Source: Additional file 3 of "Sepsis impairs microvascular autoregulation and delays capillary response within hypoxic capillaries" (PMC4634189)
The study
The authors image small blood vessels in the extensor digitorum longus hindlimb muscle of anaesthetised, ventilated male Sprague-Dawley rats, comparing sham animals with animals made septic by cecal ligation and perforation (CLP). Images were acquired 4-6 hours after the injury.

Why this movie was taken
It illustrates how haemoglobin oxygen saturation (SO2) of red blood cells (RBCs) is measured in capillaries. No fluorescent marker is used; the greyscale image shows light absorption (optical density, OD), and SO2 comes from the ratio of OD at two wavelengths (431/420 nm on the label). It opens as a plain view; overlays are present by the end: a yellow cylinder around one capillary segment, a red-to-blue bar, and plots marked SO2 (en), red, and SO2 (ex), blue, probably entrance and exit, each with a 50% mark. Scale bar 50 µm. Frame interval and whether the animal is sham or CLP are not stated for this clip.

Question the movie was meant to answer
How do red blood cells move through these capillaries, and what is their oxygen saturation at the two measured positions over time?

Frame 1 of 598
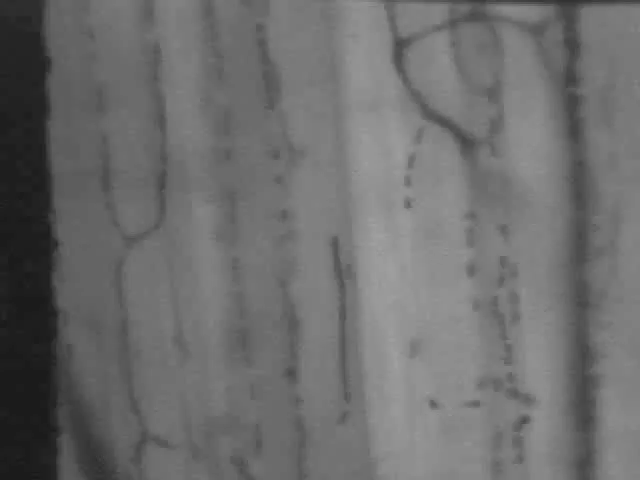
Skeletal muscle fibres are being supplied with oxygen here by capillaries that run alongside them, joined by cross-branches. Red blood cells (RBCs) squeeze through in single file, and oxygen leaves their haemoglobin, crosses the plasma and thin endothelium, and diffuses to mitochondria in the fibres. Haemoglobin itself gives the contrast, so plasma and vessels without RBCs are nearly invisible. Deoxyhaemoglobin absorbs more strongly than oxyhaemoglobin near 431 nm, while at about 420 nm the two absorb almost equally, so the OD ratio reports SO2 independently of how much haemoglobin is present. Comparing entrance with exit will probe how much oxygen RBCs give up along one segment, which depends on fibre demand, RBC supply and transit time.

The network already holds RBCs very unevenly. Some capillaries carry separate cells with plasma gaps, seen as rows of short dark dashes, while others, including the joined branches near the tissue edge, form continuous dark lines. Those lines could be packed RBCs, or fast cells blurred during the exposure. One isolated midfield column ends abruptly and may be a dense RBC train. The wide dark vessel along the fibres is probably an arteriole or venule. A single frame cannot show flow, stalling or saturation.

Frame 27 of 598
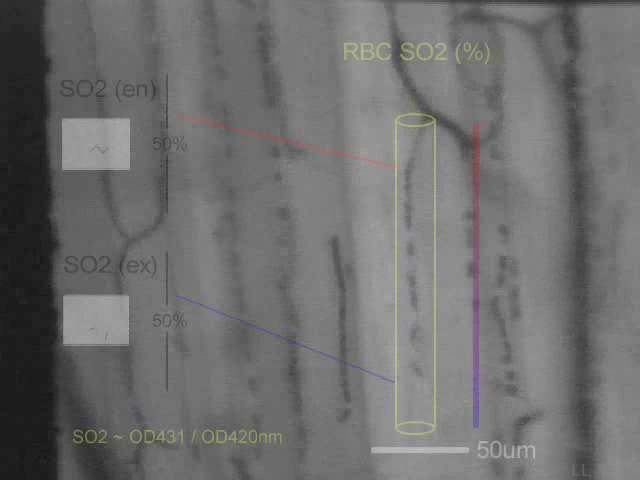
RBCs are now streaming through the outlined capillary from the SO2 (en) position toward SO2 (ex), which supports reading these as entrance and exit. Flow is unsteady: the leading file first advances at 2-4 µm per frame, almost stops around frames 14-20, then speeds up to about 7 µm per frame, covering roughly 85 µm in all while more cells enter behind it with plasma gaps. During the pause a plasma gap travels up the feeding vessel, past the origin of this capillary, so the driving flow upstream is probably fluctuating too. Ahead of the file, a few RBCs leave through the cross-branch near the segment's far end toward the neighbouring capillary, and that branch then clears. Supply here is therefore intermittent: oxygen delivery depends on how many cells arrive and how fast, as well as on their saturation.

The isolated midfield column keeps the same ends throughout. It is probably stalled or barely moving, in which case its haemoglobin would keep losing oxygen to the fibres without replacement. Steady flow through a segment dipping out of focus remains possible. RBCs in the neighbouring capillary above the cross-branch also stand almost still.

The saturation insets are still opening, so no SO2 difference can be read yet.

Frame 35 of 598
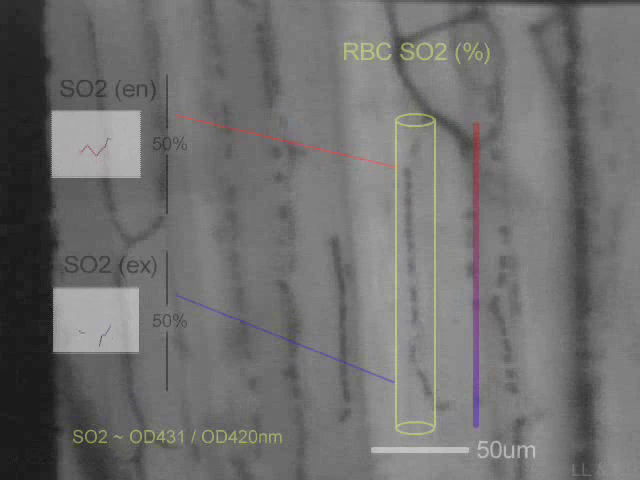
The RBC file in the outlined capillary has now reached and passed the exit position, completing its passage along the measured segment. Its leading cells turn into the cross-branch toward the neighbouring capillary and refill it, so this is a working outflow route. More cells follow in a closely spaced row, but the row thins near the entrance, so the supply is probably fluctuating again.

The plasma gap that came up the feeding vessel now travels along its upper side branch toward the wide vessel, with RBCs refilling the branch behind it. The gap shows which way blood runs there: the feeding vessel carries cells past the measured capillary's origin and on into this second route. A similar gap appears in an arm of the joined branches near the tissue edge, so at least some continuous lines are moving RBC trains. The isolated midfield column keeps the same ends, which strengthens the case for a stall without proving it.

The exit SO2 trace is broken while the entrance trace is not, which fits the exit having held no RBCs before this file arrived. The exit trace resumes low and climbs as the file passes, and the entrance trace also rises after a dip. The first cells had lingered in the capillary during the pause, so they probably lost more oxygen than those behind them. The plots are still enlarging, so values cannot be read.

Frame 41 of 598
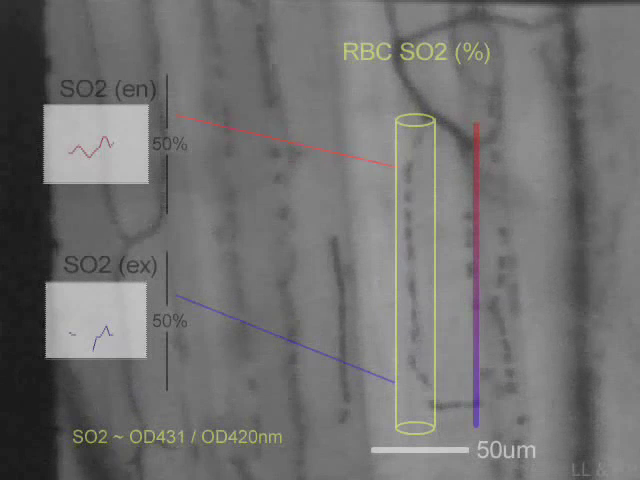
RBCs keep draining from the measured capillary into its neighbour, so the far cross-branch is carrying sustained outflow. A few cells cross first, a plasma gap follows them, and the next group then fills the branch as a nearly continuous row. More RBCs enter upstream, but they now sit as separate dashes with wider plasma gaps near the entrance. Fewer haemoglobin carriers per length of capillary would lower oxygen delivery unless the cells sped up or carried more oxygen; they do not speed up here, moving at about 3-6 µm per frame.

The plasma gap in the feeding vessel's upper branch moves on to the junction beside the wide vessel, with an RBC column closing in behind it. This confirms a second active route, although entry into the wide vessel itself is not resolved.

The early break in the exit SO2 trace remains, and the newer part of the trace has risen and then dipped, as has the entrance trace. The plots are still enlarging, so oxygen loss cannot yet be calculated. The isolated column remains fixed, still consistent with a stall.

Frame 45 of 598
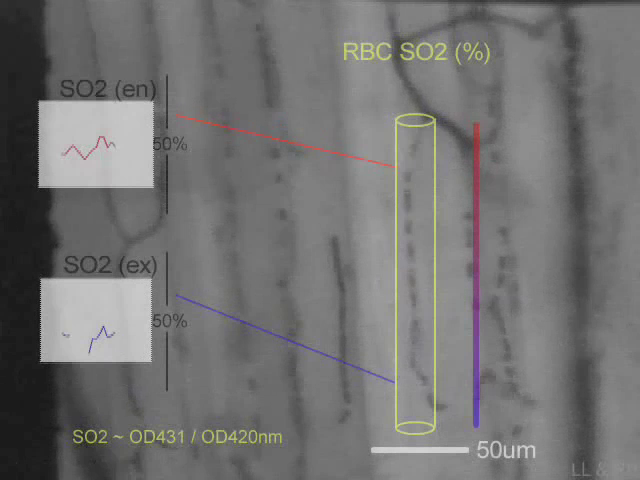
RBCs leave the measured capillary in bursts, and the far cross-branch now passes from a packed group to plasma. Its nearly continuous row holds for a frame, then clears from the measured-capillary side as the last cells cross to the neighbour. By the end, the next cells have only reached the turn. Spacing set by the uneven supply upstream is therefore probably carried through to the outflow, so the fibres beside this branch receive oxygen in pulses, which diffusion and myoglobin would smooth.

Behind them, RBCs still travel as separate cells with wide plasma gaps near the entrance, so the sparse supply persists. At the far end of the feeding vessel's upper branch, RBCs refill the junction beside the wide vessel while plasma passes into the limb that runs down alongside it. The isolated column does not move.

Both SO2 traces gain a short new stretch at their newest ends, ending level or slightly higher, and the early break in the exit trace persists. The plots are still enlarging, so oxygen loss cannot yet be calculated.

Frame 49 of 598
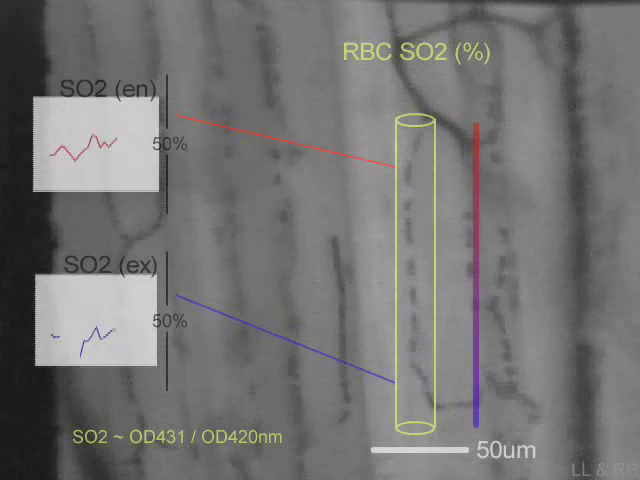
The measured capillary delivers its next pulse of RBCs to the neighbour, so outflow through the far cross-branch resumes after the plasma-filled pause. The file waiting at the turn advances steadily and refills the branch with a thin, nearly continuous row that reaches the neighbour by the end. Behind it, cells still arrive singly, with a clear plasma gap just upstream of the exit. That gap will probably become the next lull in outflow, which fits spacing set upstream being carried through the segment. The fibres here would then receive oxygen in successive pulses.

Both SO2 traces lengthen at their newest ends while the plots enlarge. The entrance SO2 trace adds a small fluctuation and then a rise, and the exit trace lengthens slightly, with its early gap still present. Oxygen loss cannot be calculated until the plots match the 50% marks. The isolated column remains fixed.

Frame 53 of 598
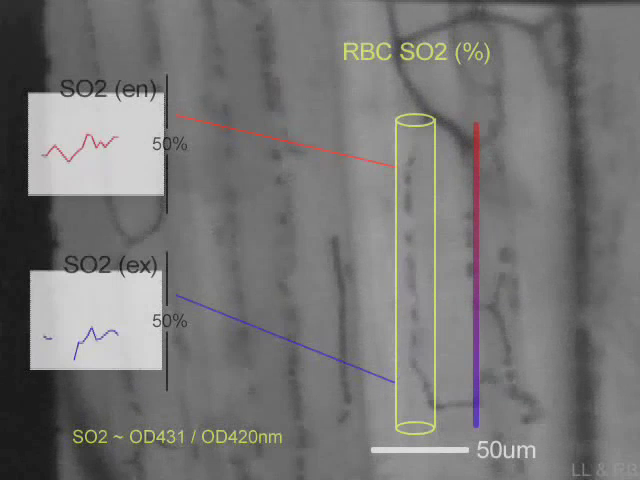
The neighbouring capillary, whose RBCs had stood still above the cross-branch from the start, now begins to flow. Around frames 51-52 its whole row shifts downstream together, the upper stretch thins, and cells persist lower down, where the cross-branches join it. So sudden a start along the whole row suggests a change in driving pressure across this capillary or release of an obstruction, though neither can be seen.

The measured capillary keeps passing on its supply in pulses, and the plasma gap noted just upstream of the exit becomes a brief lull in outflow, as expected. The far cross-branch first loses the part of its RBC row nearest the neighbour, then refills from the turn until the row again reaches that vessel. This lull is short, so outflow probably depends on the length of each plasma gap and on cell speed rather than on a blocked branch. The stretch at the capillary's entrance looks emptier, perhaps the start of another gap.

The entrance SO2 trace levels off after its rise, while the exit trace peaks and dips slightly. With the plots still enlarging, that difference cannot yet be read as oxygen loss. The isolated column stays fixed.

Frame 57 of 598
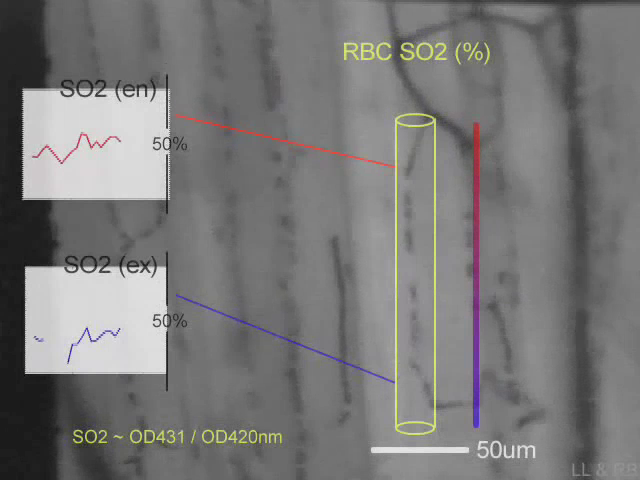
The measured capillary receives a new group of RBCs, so the empty stretch at its entrance was a short plasma gap. The group comes in from the feeding vessel as a faint streak that darkens and lengthens until it joins the cells at the entrance position. Farther along, cells remain separate, with a clear plasma gap near mid-segment, while the far cross-branch still carries a row toward the neighbour. Supply and outflow therefore continue together, with uneven spacing between them. The neighbouring capillary, now flowing, receives fresh RBCs from its upstream end.

Near the tissue edge, a single RBC climbs the stem to the point where the two arms meet, while cells in the arms move away from that point. The stem therefore feeds the arms, and blood divides there. The arms break from smooth lines into separate cells as flow slows, which supports reading those lines as moving RBC trains.

The entrance SO2 trace dips slightly after its plateau, while the exit trace dips and then rises. These small opposite changes need not mean altered oxygen loss, since different cells may be at each position and the plots are still enlarging. The isolated column stays fixed.

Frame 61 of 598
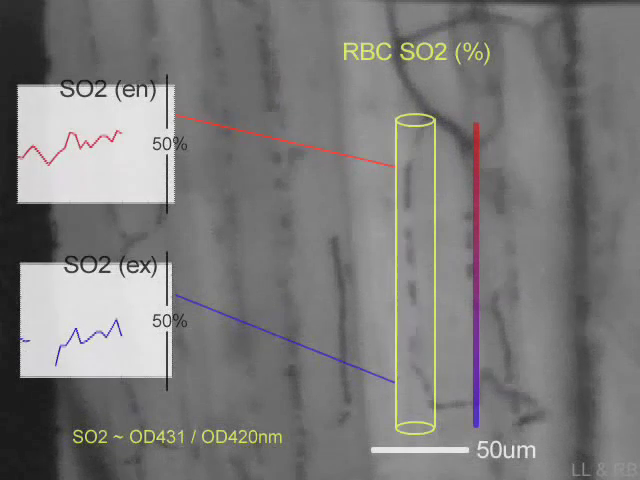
The measured capillary carries its newest RBC group into the segment. The group that had just joined the entrance now forms a dense row passing the SO2 (en) position, while the short stretch linking it to the feeding vessel becomes paler and holds few cells. Another sparse interval is therefore probably following. The plasma gap near mid-segment has moved toward the exit with the cells on either side of it, which supports spacing being set upstream. The far cross-branch still carries a row to the neighbour, so outflow has not yet felt this gap.

Near the tissue edge, the next RBCs from the stem reach the fork and extend mostly into one arm as a nearly continuous row, while the other arm fades. The fork therefore splits its cells unequally for the moment, as diverging microvessels commonly do when one branch flows faster.

The entrance SO2 trace rises to a new high and levels off, whereas the exit trace peaks and then falls. This may be cell-to-cell variation or measurement noise, and the plots are still enlarging, so it does not establish greater oxygen loss. The isolated column remains fixed.

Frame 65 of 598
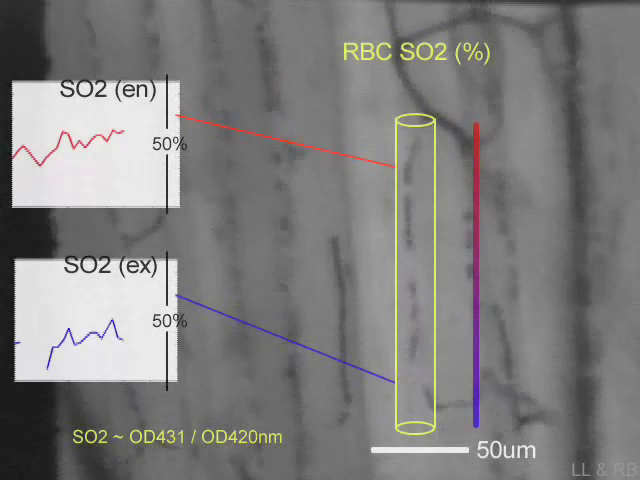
The measured capillary is refilled from its feeding vessel sooner than I expected, so the sparse interval at the entrance is brief. A thin row of RBCs soon spans the pale stretch and joins the dense group, which has moved on past the SO2 (en) position as a longer, looser file. Farther along, the plasma gap has reached the exit, between the cells nearing it and those already at the turn. The far cross-branch thins and then refills from cells at the turn, before this gap can have arrived; that lull probably reflects a smaller gap ahead of it.

Near the tissue edge, the RBC row from the stem lengthens along one arm, away from the fork, until it is almost unbroken, while the other arm receives only scattered cells, so the unequal split persists.

Entrance SO2 stays near its recent high, and exit SO2 levels off after its fall. The settled values suggest oxygen loss between the positions, but the plots are still enlarging, so it cannot be calculated. The isolated column stays fixed.

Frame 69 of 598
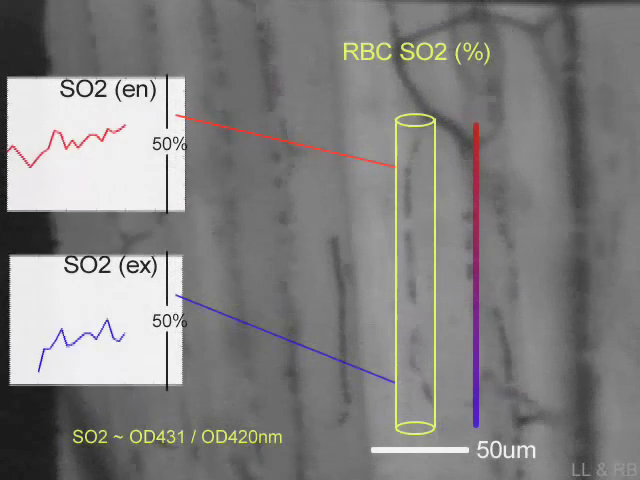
The measured capillary enters another outflow lull as the plasma gap that had reached the exit passes into the far cross-branch. The last RBCs cross to the neighbouring vessel and the branch is nearly clear by the end, while the next cells pass the SO2 (ex) position and reach only the turn. This again fits spacing set upstream being carried through the segment. Behind them, RBCs advance in short files separated by plasma, with a thin supply still entering, so delivery should resume soon. Beyond the neighbour, a front of RBCs now reaches the edge of the wide vessel for the first time, so blood from these capillaries probably drains into it.

Near the tissue edge, a gap in the stem reaches the fork and passes into the arms, and the next RBCs then darken the stem and fork before spreading into the arms. This again shows the stem feeding the arms.

Entrance SO2 rises slightly to a new high; exit SO2 dips, then recovers. Because both now end upward, this interval does not suggest increasing oxygen loss, though different cells are sampled at each position and the plots are still enlarging. The isolated column stays fixed.

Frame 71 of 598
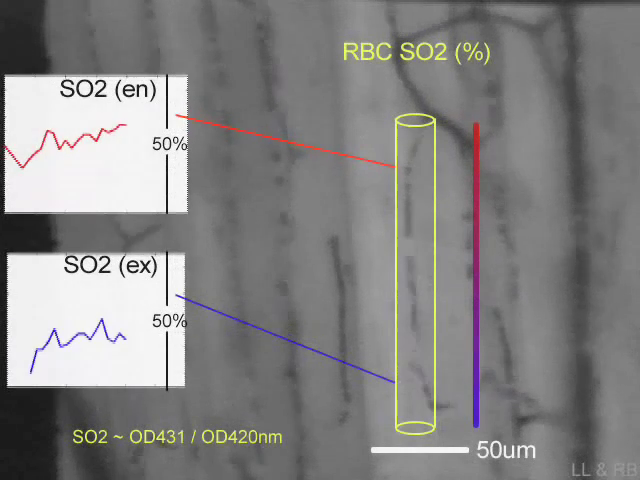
The measured capillary is ending its outflow lull, as expected: the RBCs that had reached only the turn now bend into the far cross-branch and start to refill it. Their leading edge has covered only the first part of the branch and has not visibly joined the neighbouring vessel, so the next oxygen pulse is just beginning there. Behind them, the files along the segment advance together by roughly 11 µm, and the plasma gap between two files travels with them to just upstream of the exit. That gap will probably produce another short lull. A thin row still enters from the feeding vessel, so supply continues at low cell density.

Entrance SO2 levels off at its recent high, while exit SO2 dips slightly after its recovery. A change this small could be cell-to-cell variation or noise, so it does not show altered oxygen loss, and the plots are still enlarging. The isolated column stays fixed.

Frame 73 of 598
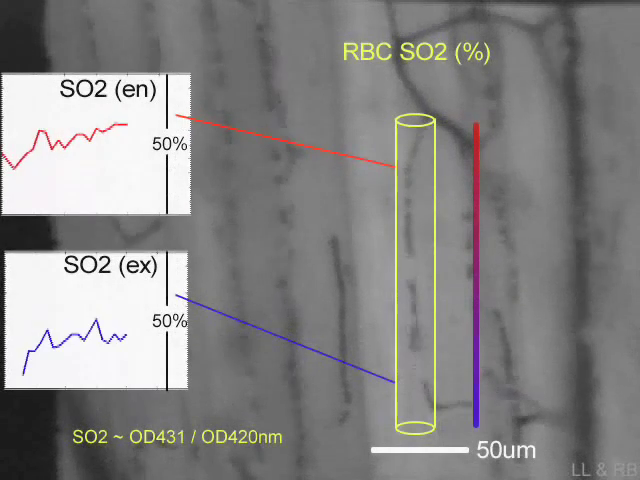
The measured capillary restores outflow to its neighbour, as RBCs that had filled only the first part of the far cross-branch advance about 10 µm and form a thin, continuous row reaching the neighbouring vessel's edge. Behind them, the next file moves downstream by a similar distance, carrying the plasma gap onto the exit position. Because this gap now directly follows the cells at the turn, another short lull should come next. A pale, thin row still links the entrance to the feeding vessel, so supply remains sparse but unbroken.

Entrance SO2 stays level, while exit SO2 rises slightly and reverses its last dip, which supports reading that dip as cell-to-cell variation or noise. The entrance trace now ends above the level of its 50% mark and the exit trace below its own, consistent with RBCs giving up oxygen to the fibres along the segment. The difference remains provisional while the plots enlarge. The isolated column stays fixed.

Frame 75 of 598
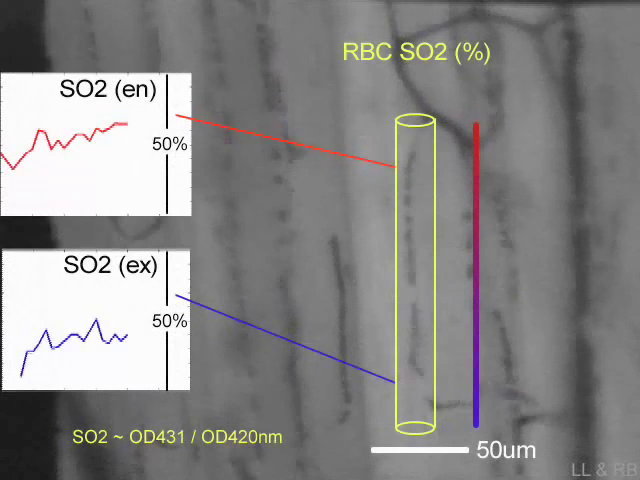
The measured capillary is beginning the short outflow lull I expected. The last RBCs of the leading group have left the turn and lie in the far cross-branch, so plasma now fills the turn behind them. The branch itself still holds a continuous row, so the neighbouring vessel has yet to feel the pause. The next file has moved downstream by about 11 µm, bringing its front close to the SO2 (ex) position, so the lull should be brief. The file behind it advances by the same distance, keeping the plasma gap between them, which again supports spacing being set at the entry and carried through.

At the entrance, the thin row linking the segment to the feeding vessel has broken, and its tail has moved inside. A new plasma gap is therefore opening, which will probably become a later dip in oxygen delivery.

Neither SO2 trace gains a clear new reading, so the provisional entrance-to-exit difference stands unchanged. The isolated column stays fixed.

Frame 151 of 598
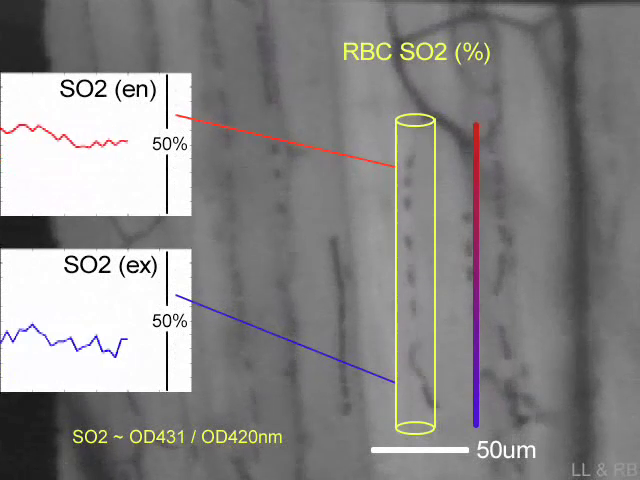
RBCs in the measured capillary now slow in bouts and enter it carrying less oxygen, while still giving some up before they leave. Their speed falls from about 5 µm per frame to as little as 2-3 around frames 96-100 and again in two bouts between frames 110 and 137, with wide plasma gaps, then returns to about 5. With the plots fully open and scrolling, entrance SO2 falls over these slow bouts from a brief peak well above 50% to about 50% and levels off; exit SO2 stays below 50% and drifts lower before a partial recovery. If each axis spans 0-100%, as its ten equal divisions suggest, entrance SO2 goes from roughly 64% to 52% and exit SO2 from 40% to 37%. Slower cells spend longer giving up oxygen upstream, which probably explains the entrance fall, although a change in the supplying blood is possible.

The neighbouring capillary stops again at about frame 138, its RBCs holding position while the measured capillary recovers, so adjoining capillaries can lose flow independently.

RBCs continue mainly as single cells or short files, and the far cross-branch empties and refills repeatedly, ending nearly clear with cells at the turn. The isolated column keeps nearly the same ends over this longer interval, strengthening the case for a stall.

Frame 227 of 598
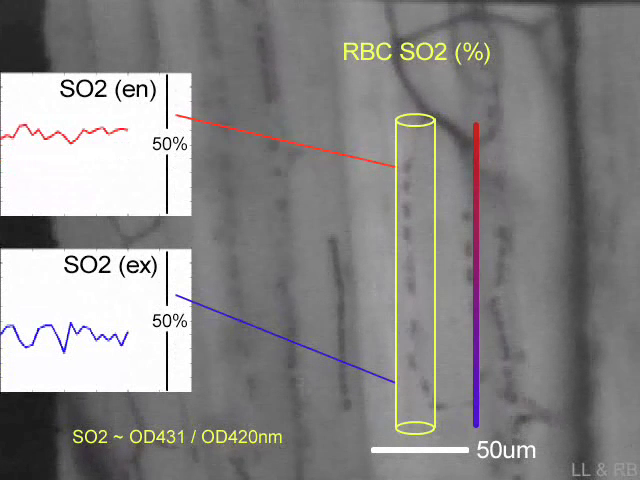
The RBCs entering the measured capillary regain oxygen, so the earlier entrance decline was temporary. They now move at a steady 5 µm or so per frame, faster than in the preceding slow bouts, so the recovery fits less oxygen lost on the way in. On the assumed 0-100% axis, entrance SO2 rises from about 52% to a peak near 63%, dips to about 51%, then recovers and settles near 60%. Exit SO2 swings more widely, from roughly 28% to 48%, and ends near 42%. The persistent drop of nearly 20 points supports oxygen loss to the fibres along the segment. Because speed hardly changes, the exit swings are more likely noise or differences between cells than changes in transit time.

RBCs still travel singly or in short files, and the far cross-branch repeatedly fills and thins. The neighbouring capillary stays stopped until about frame 187 and then restarts, while cells from the cross-branch keep passing on toward the wide vessel. In the limb below their junction, RBCs now run back up and join this outflow, reversing their earlier downward course. The wide vessel may therefore be a collecting venule.

Several separate RBCs beside the red-to-blue bar keep their positions and spacing, as does the isolated column, so some capillaries are probably stalled beside flowing ones.

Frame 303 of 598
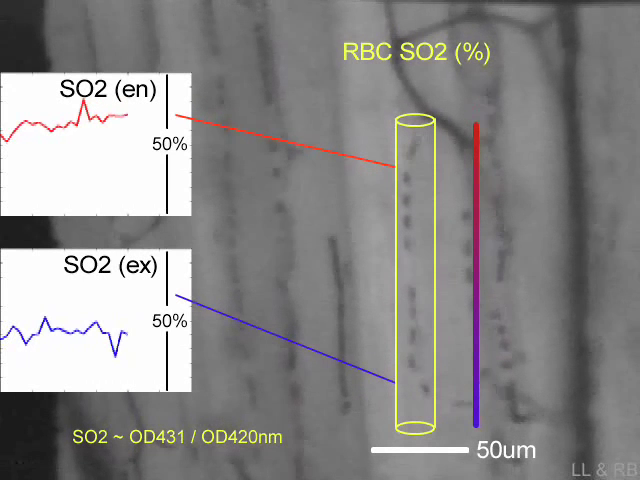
The RBCs entering the measured capillary become better oxygenated, yet those leaving do not, so the oxygen drop along the segment widens. On the assumed 0-100% axis, entrance SO2 dips to about 52%, climbs in steps, spikes briefly near 80% and settles near 70%. Exit SO2 mostly stays around 40-45%, apart from one short dip to about 25%, and ends near 40%. The difference thus grows from nearly 20 to about 30 points. Cell speed (about 5 µm per frame) and spacing (about 65 per mm) hardly change, so neither slower transit nor fewer cells readily explains this. Better oxygenated blood from upstream is the simplest reading, since a steeper oxygen gradient to the fibres would also draw more out; higher consumption is not established. The lone spike and dip may be noise or single unusual cells.

RBCs still pass singly or in short files, and the far cross-branch fills, thins, refills and ends nearly clear. The neighbouring capillary keeps flowing, its long row breaking into separate cells. RBCs from the cross-branch run on toward the wide vessel, strengthening the collecting-venule reading. The isolated column and the cells beside the bar stay put, still consistent with stalls.

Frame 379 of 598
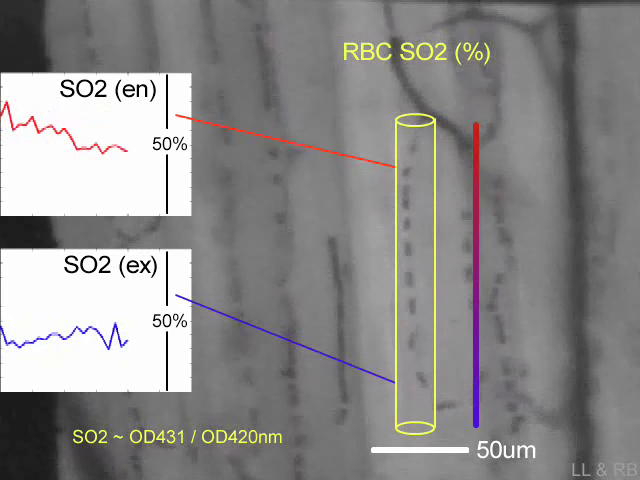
RBCs in the measured capillary slow down, and those entering lose the oxygen advantage they had gained. Their speed falls from nearly 5 µm per frame to about 3 after frame 340, while their spacing stays the same, so fewer cells arrive per unit time. On the assumed 0-100% axis, entrance SO2 makes another brief spike near 80%, then steps down from about 70% to 45%, with its steepest fall just after this slowing. Exit SO2 mostly fluctuates between about 30% and 48%, ending near 36%, so the difference falls from about 30 to 10 points. Slower cells have longer to lose oxygen before reaching the entrance, which probably explains much of the fall; a change of source blood is possible. Late in the interval, a plasma gap again passes up the feeding vessel and into its upper branch. Lower fibre consumption is not established.

In the neighbouring capillary, the RBC row halts around frame 313, shifts briefly near frames 333-341, then stops. The measured capillary still sends cells into the far cross-branch, so flow differs between adjoining vessels. The isolated column's upper end and the cells beside the bar remain fixed, but from about frame 365 the column's lower end creeps downstream by a few µm. It is therefore a nearly stagnant RBC train rather than a rigid plug.

